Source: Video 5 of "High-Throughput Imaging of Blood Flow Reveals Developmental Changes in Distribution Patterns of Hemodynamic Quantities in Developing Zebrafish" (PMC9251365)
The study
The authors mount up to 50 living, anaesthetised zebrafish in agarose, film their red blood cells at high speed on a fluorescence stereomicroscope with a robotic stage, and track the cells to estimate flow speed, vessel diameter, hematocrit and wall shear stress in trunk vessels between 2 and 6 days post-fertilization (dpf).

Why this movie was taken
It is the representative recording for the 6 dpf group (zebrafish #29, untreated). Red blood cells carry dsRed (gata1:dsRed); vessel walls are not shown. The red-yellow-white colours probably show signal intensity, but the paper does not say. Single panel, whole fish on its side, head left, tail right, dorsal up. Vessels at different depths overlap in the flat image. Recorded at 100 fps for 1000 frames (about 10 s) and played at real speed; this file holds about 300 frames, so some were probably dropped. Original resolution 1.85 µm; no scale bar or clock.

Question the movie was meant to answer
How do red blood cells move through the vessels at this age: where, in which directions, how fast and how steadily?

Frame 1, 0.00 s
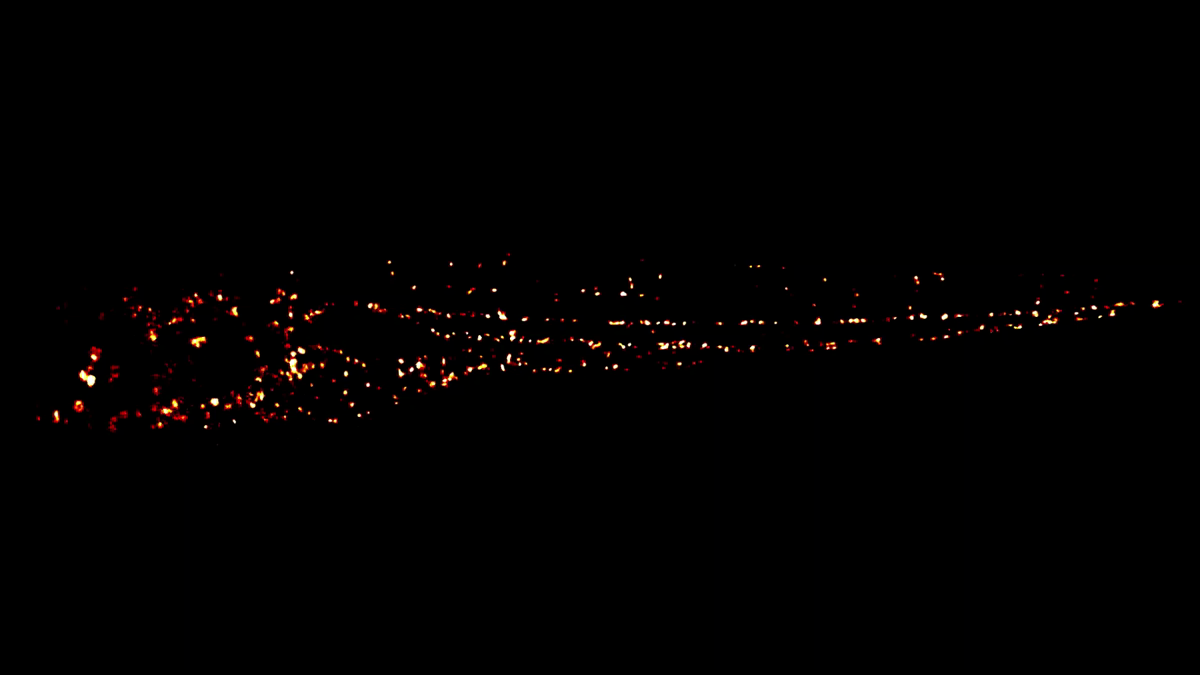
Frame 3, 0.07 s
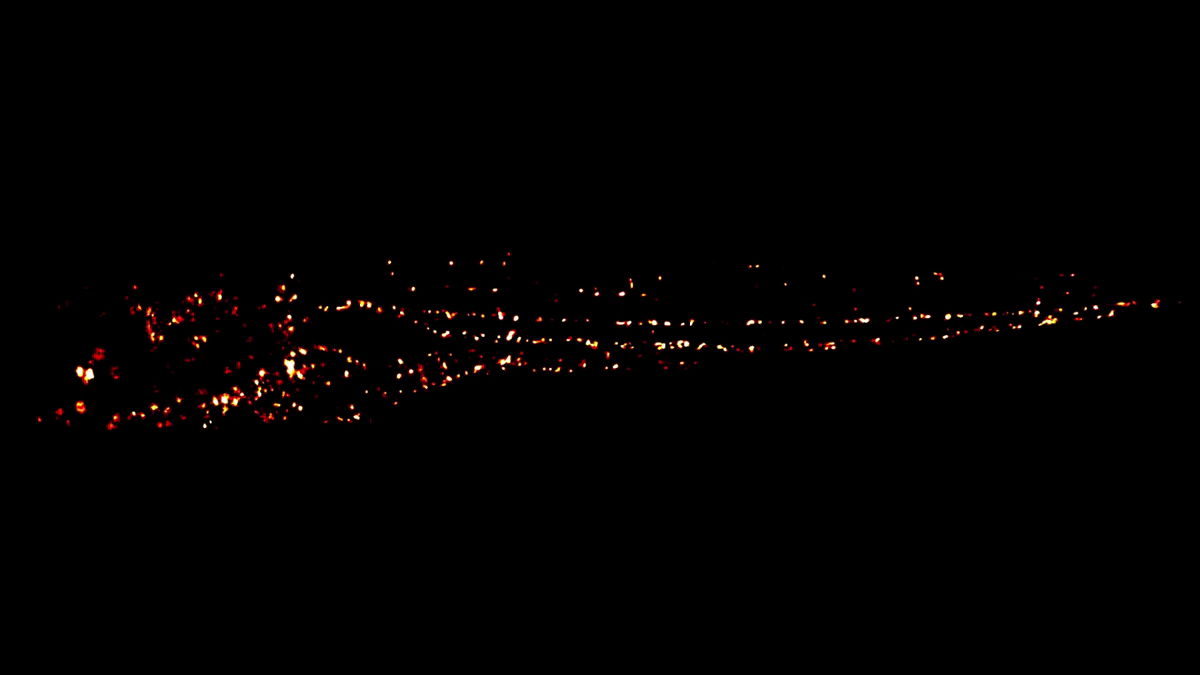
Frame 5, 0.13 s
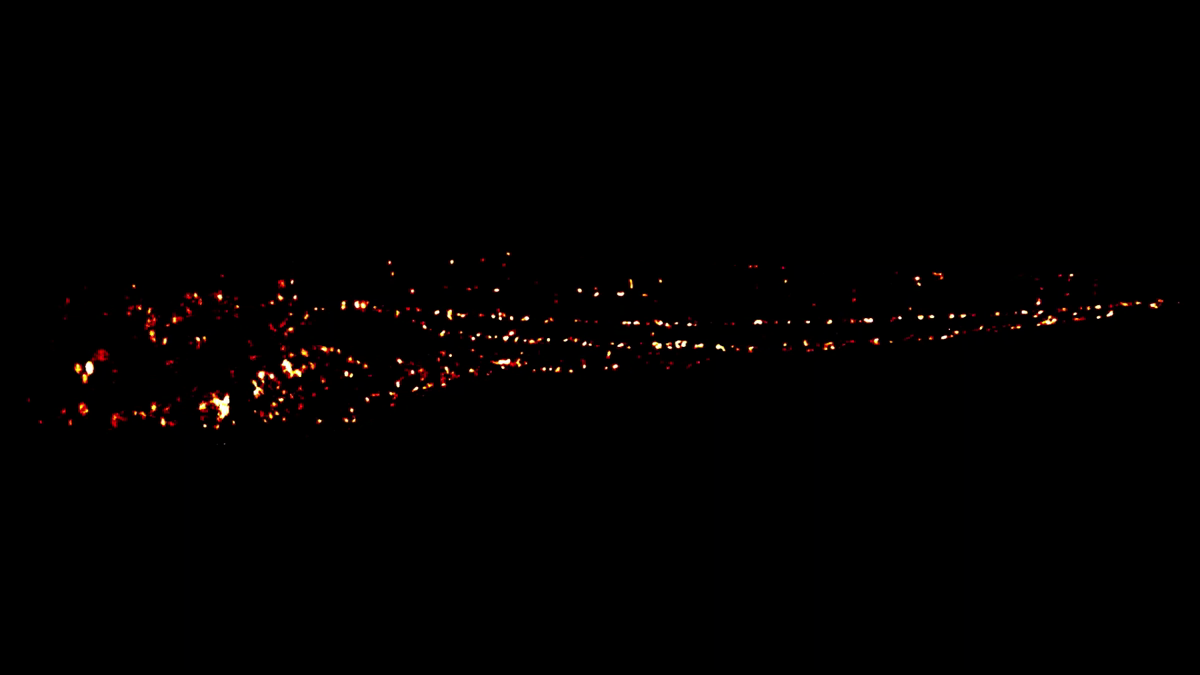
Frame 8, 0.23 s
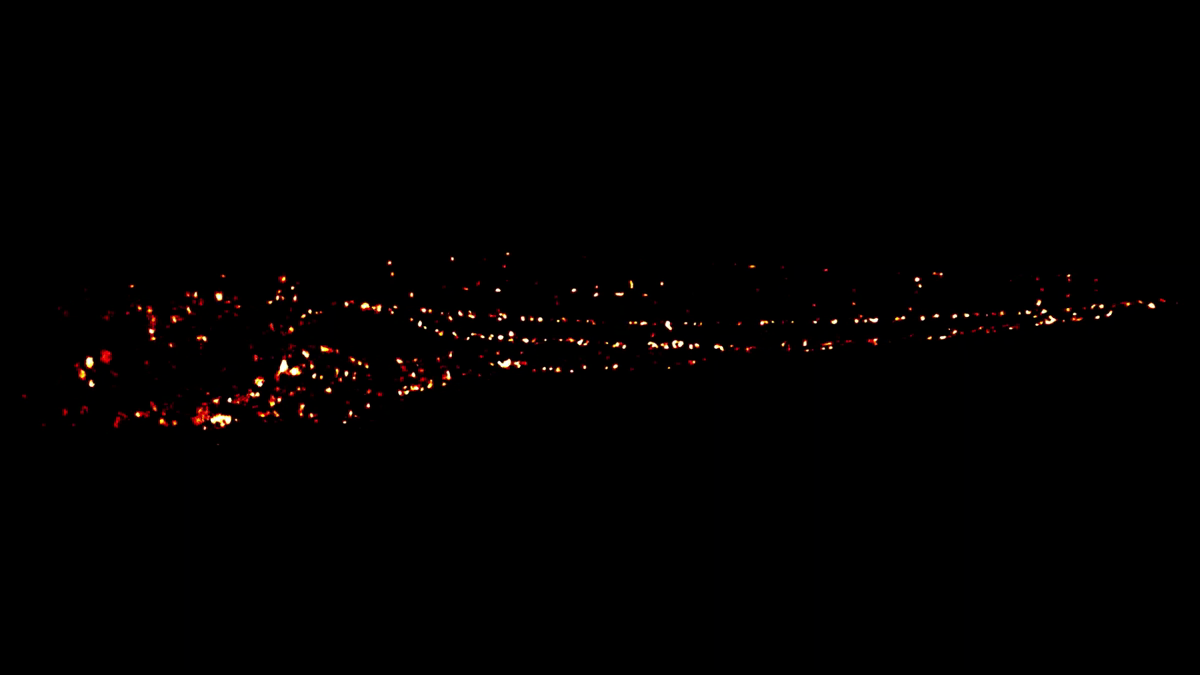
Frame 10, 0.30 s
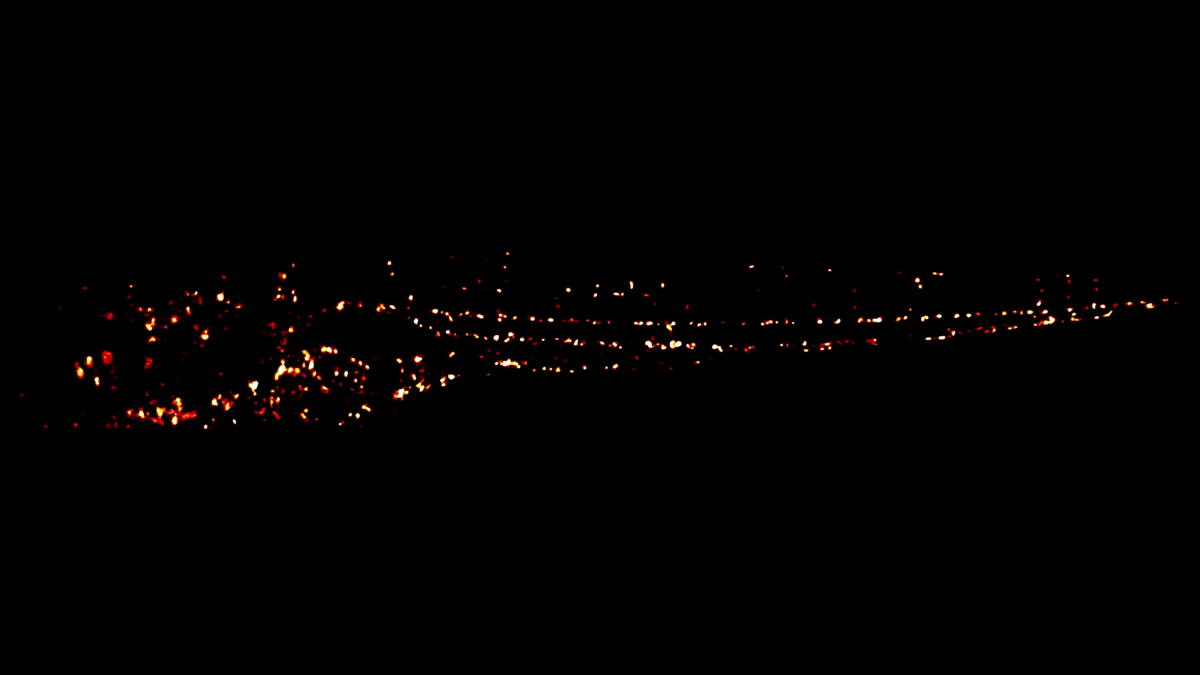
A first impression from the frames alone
One small bright body seems to swing with each heartbeat and is never ejected. In the close-ups, a compact spot the size of a red cell returns to nearly the same place whenever the cycle returns to the same phase. Near ejection it lies under the rear of the ventricle (0.00, 0.30, 3.65, 4.55, 4.85, 8.80, 9.40, 10.00 s). About a quarter beat later that place is empty and a similar spot lies farther forward (0.07, 3.11, 3.41, 3.71, 8.56 s). At intermediate phases a spot lies between the two (1.97, 2.27, 2.54, 2.84 s). The blood load turns over completely every 0.3 s, so a free cell could not do this for about 33 beats. I infer one cell or fluorescent body attached to the ventricular wall, caught in the wall's inner meshwork or lying in the pericardial space. If it is on the wall, it reports motion of a wall the movie otherwise hides. That it is a single body is also inferred, because different cells could pass the same points.

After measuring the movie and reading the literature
Separate spots under the heart mimic swinging
What looked like one bright body swinging under the beating heart of a young zebrafish is better read as at least three separate small spots, each staying near its own place and brightening at its own moment of the heartbeat.

The decisive recordings, full-rate tracking with a wall marker and depth, do not exist here, so what the spots are made of and whether they touch the heart remain untested. All positive counts come from one 6 dpf fish.

In this larva the heart beats every 0.304 s, and compact spots do return at the ventral edge of the ventricle at fixed moments of the beat. The first reader's frames are accurate. The rear spot was found in 34 of 34 beats, the forward in 33 of 33 and the intermediate in 31 of 33. A detector given no positions returned the same three. Chance passage of blood cells is a poor explanation, least securely for the intermediate spot, whose neighbourhood gives high control counts.

They are better read as separate bodies. In a window with little blood, the forward spot accompanied the rear spot in 16 of 25 frames, against at most 2 at 49 control places; forward and intermediate spots coexisted in 21 of 35. Sorted by phase, each draws its own track drifting about 3 pixels, with no path across the 24 pixels between rear and forward spots. One result points the other way: at a given phase, rear and forward brightness are anticorrelated (r -0.36 to -0.63). A handover would do this; so would small differences in beat timing.

A fourth spot near (205,426) stays bright throughout the beat until about frame 100, then dims in the contracted phase and is lost by about frame 190. A retained red cell working loose is possible, but it was seen once.

Why the others brighten in turn is uncertain. When the ventricle is full, its two deepest dips in brightness lie at the forward and intermediate sites and hold their place. Removing a stationary bright feature would leave such dips. However, the rear spot has no clear dip, a real notch in the ventricle could look alike, and the Methods passages read describe no subtraction. Retained cells are almost as likely.

No spot was detected in three younger fish; planted spots were mostly recovered at the heart margin but less well inside bright ventricles.

The paper's figures opened (1, 4, 9, 10, S3, S9) concern trunk vessels and heart rate, not these spots. The nearest work opened, PMC8284633, tracks moving blood cells and heart wall together. The single swinging body does not hold; a briefly retained cell is a weak lead.

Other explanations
1. One body swinging about 24 px each beat (first reader). For: strict phase locking; B-C anticorrelation at fixed phase (r -0.36 to -0.63); 30 fps sampling could miss a fast jump. Against: B with C in 16/25 frames, C with D in 21/35, no intermediate path. About 5%.
2. Several retained cells on the wall, between trabeculae or in the pericardial space, dimming as they leave focus. For: cell-like size; A is lost after seconds. Against: no wall or depth channel; dips at C and D. About 40% for B-D, about 55% for A.
3. Different free blood cells passing the same points. For: ventricular blood covers the sites for part of each beat. Against: B 34/34 and C 33/33 beats; best unrelated control 27/34 and 18/33. D is less secure: control places beside C's site reach 27/33. About 3% for B and C.
4. Reflection or scatter from the filled ventricle. For: a faint arc near (231,432) appears only when it is full. Against: B, C and D are bright when it is empty. About 5%.
5. Frame blending or compression. For: the file was reduced from 100 to 30 fps, and the B-C anticorrelation. Against: B stays near full brightness (237) while C averages 36, though display clipping weakens this; no repeated frames. About 4%.

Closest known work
Nearest: PMC8284633 (opened, passages): tracks gata1a:dsRed blood cells and the moving myocardium together in 3-5 dpf hearts. Same reporter type and chamber; differs in having depth and a wall marker, and the passages read describe moving cells only. Left as new: at most a possible seconds-long arrest of one spot (A) in one fish.
PMC6463151 (opened, passages): simulated slow vortices between trabeculae, a possible setting for retained cells. PMC4048602 (opened, passages): tcf21+ cells or aggregates in the pericardial space at 74-120 hpf; similar place, different marker. PMC5946799 (opened, passages): static background structure can corrupt bright-field flow recovery unless removed. Searches in checks returned no matching report.

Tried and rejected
A full-swing path: tested by phase-folded medians, phase-sorted kymograph, simultaneous-spot counts with 49 control places and a corridor test. Frame differencing as the processing: unlikely by inspection, since A and B stay bright while barely moving. Blood deficit at A's site after it left: uninformative, as A lies at the margin. B's path in the filled phase: failed, blood entered the window. A first fixed-box tracker under-counted A. The earlier looser count of B with C (28 low-blood frames) includes phases when stray blood may sit at C, so the stricter window in a check replaces it.

